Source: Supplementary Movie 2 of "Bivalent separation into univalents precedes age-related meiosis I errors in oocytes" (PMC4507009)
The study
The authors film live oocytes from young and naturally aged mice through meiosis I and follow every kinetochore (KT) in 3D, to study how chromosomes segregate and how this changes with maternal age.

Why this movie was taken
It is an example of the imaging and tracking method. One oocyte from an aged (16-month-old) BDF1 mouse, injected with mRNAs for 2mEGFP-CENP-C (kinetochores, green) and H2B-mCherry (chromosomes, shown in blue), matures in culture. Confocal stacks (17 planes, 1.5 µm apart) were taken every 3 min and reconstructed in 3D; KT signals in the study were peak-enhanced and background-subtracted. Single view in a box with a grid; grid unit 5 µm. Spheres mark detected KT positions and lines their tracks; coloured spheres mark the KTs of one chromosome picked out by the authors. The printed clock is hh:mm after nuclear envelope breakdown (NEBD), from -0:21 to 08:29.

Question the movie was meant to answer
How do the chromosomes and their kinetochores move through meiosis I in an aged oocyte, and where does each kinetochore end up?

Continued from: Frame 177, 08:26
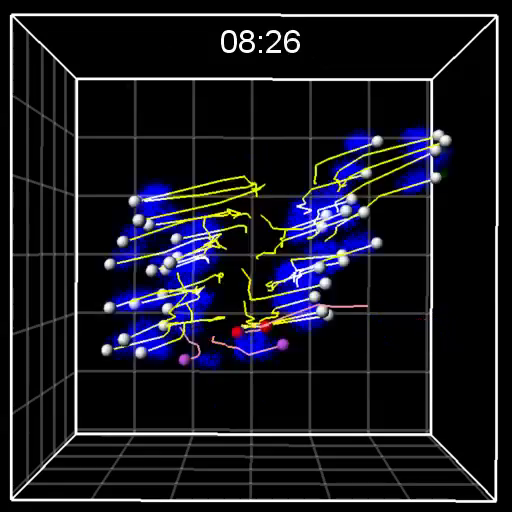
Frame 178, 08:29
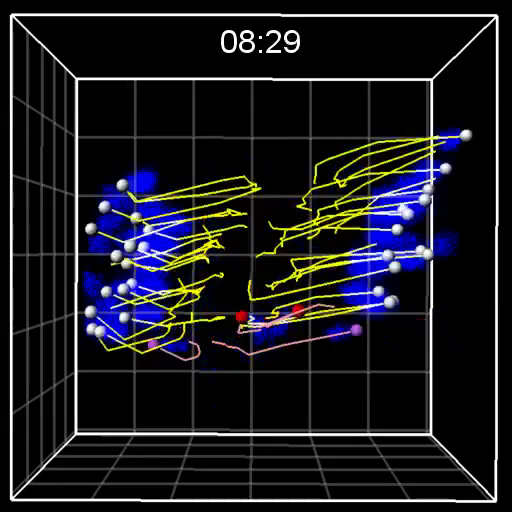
The two homolog sets are now being carried well apart, while the oocyte splits one univalent into sister chromatids and leaves the other lagging. Many kinetochores on the right advance another 5–7 µm and those on the left about 3 µm, and the chromatin gap widens to about 15 µm. The leading ones on the left slow as trailing ones catch up, drawing that set together. Whole-spindle drift, or a tilt that brings the right-hand set nearer the viewer, may explain the unequal sides.

The already-parted sisters double their separation, from about 8.5 to 17.5 µm, each now with its own H2B-mCherry patch, confirming equational division of this univalent. The other univalent's sister kinetochores open only from 2.5 to about 5 µm, mainly because the right one moves, and still flank shared chromatin. Opposing pulls are probably stretching centromeric cohesion that has not fully failed.

The movie ends before its fate is settled. If it also splits (a balanced predivision), each side would inherit two single chromatids, which could segregate at random in meiosis II and produce an aneuploid egg.

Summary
Meiosis I depends on linkage between homologs, which lets microtubules tension each bivalent until separase cuts the cohesin. In this aged oocyte, chromatin condensed around NEBD and clustered centromeres dispersed by about 00:51. By 01:29 nearly all 40 expected kinetochores were distinguishable. Bivalents then made one-sided runs and recoils, suggesting repeated attachment correction, and shared a tilted axis by 03:23. Most gathered into a loose plate by 05:20, which blurred and recovered before anaphase.

One bivalent failed. It recoiled at 01:56, was overstretched from 02:26 with partial recoils at 02:35 and 03:50, and broke into two univalents at about 04:44–04:47, plausibly through age-weakened cohesin. The univalents then made long excursions, met briefly twice and exchanged sides. One first showed separate sister kinetochores at 07:05, over an hour before anaphase began near 08:20. The other bivalents separated their homologs within minutes. By 08:29 one univalent had divided into sister chromatids, while the other lagged under apparent two-way pulling. Spindle forces and cohesin are inferred, since neither was labelled. Distances are projections read on the back grid: perspective inflates nearer objects by up to about a third, and depth is left out.

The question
The movie answers this partly. It shows clearly how kinetochores move: erratic runs (01:29–02:26), oriented stretching and uneven congression (03:02–05:20), then coordinated opposite movement (08:20–08:29). About 19 unmarked kinetochores reach each side, as expected if 19 bivalents segregate normally, although I could not follow every pair through crowding. The authors' chromosome separates early (04:44–04:47). At 08:29 the sisters of one homolog lie on opposite sides, about 17.5 µm apart, but those of the other remain central, about 5 µm apart, so their destination is unknown. One aged oocyte without a young comparison cannot show how age changes segregation.

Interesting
1. The failing bivalent recoiled, then stayed overstretched for over two hours before abrupt release. Another stretched to about 7 µm yet recovered. Residual cohesin or chromatin tethers may differ in strength; moderately sure, because thin links are unresolved. Super-resolution imaging with labelled REC8, or laser-cutting the stretched region, could test this.

2. One univalent lay some 20 µm from the centre of the mass for about an hour, and anaphase began just as it arrived back. The spindle checkpoint may have delayed anaphase, but in other mouse oocytes a few misaligned or unpaired chromosomes provoke only a weak checkpoint response (PMC3898714), so coincidence is quite possible; low confidence from one cell. Imaging MAD2 and securin, with and without MPS1 inhibition, could distinguish these.

3. One univalent's sisters began parting before anaphase, while the other's stayed close until anaphase and then lagged. Attachment geometry or remaining centromeric cohesion may differ. Age need not be the reason: in the authors' movie of a young Sycp3-/- oocyte, labelled unbalanced predivision, one univalent also splits its sisters while the other does not. I am sure of the timing, unsure of the cause. Live microtubule imaging and shugoshin or REC8 measurements on each univalent could separate these.

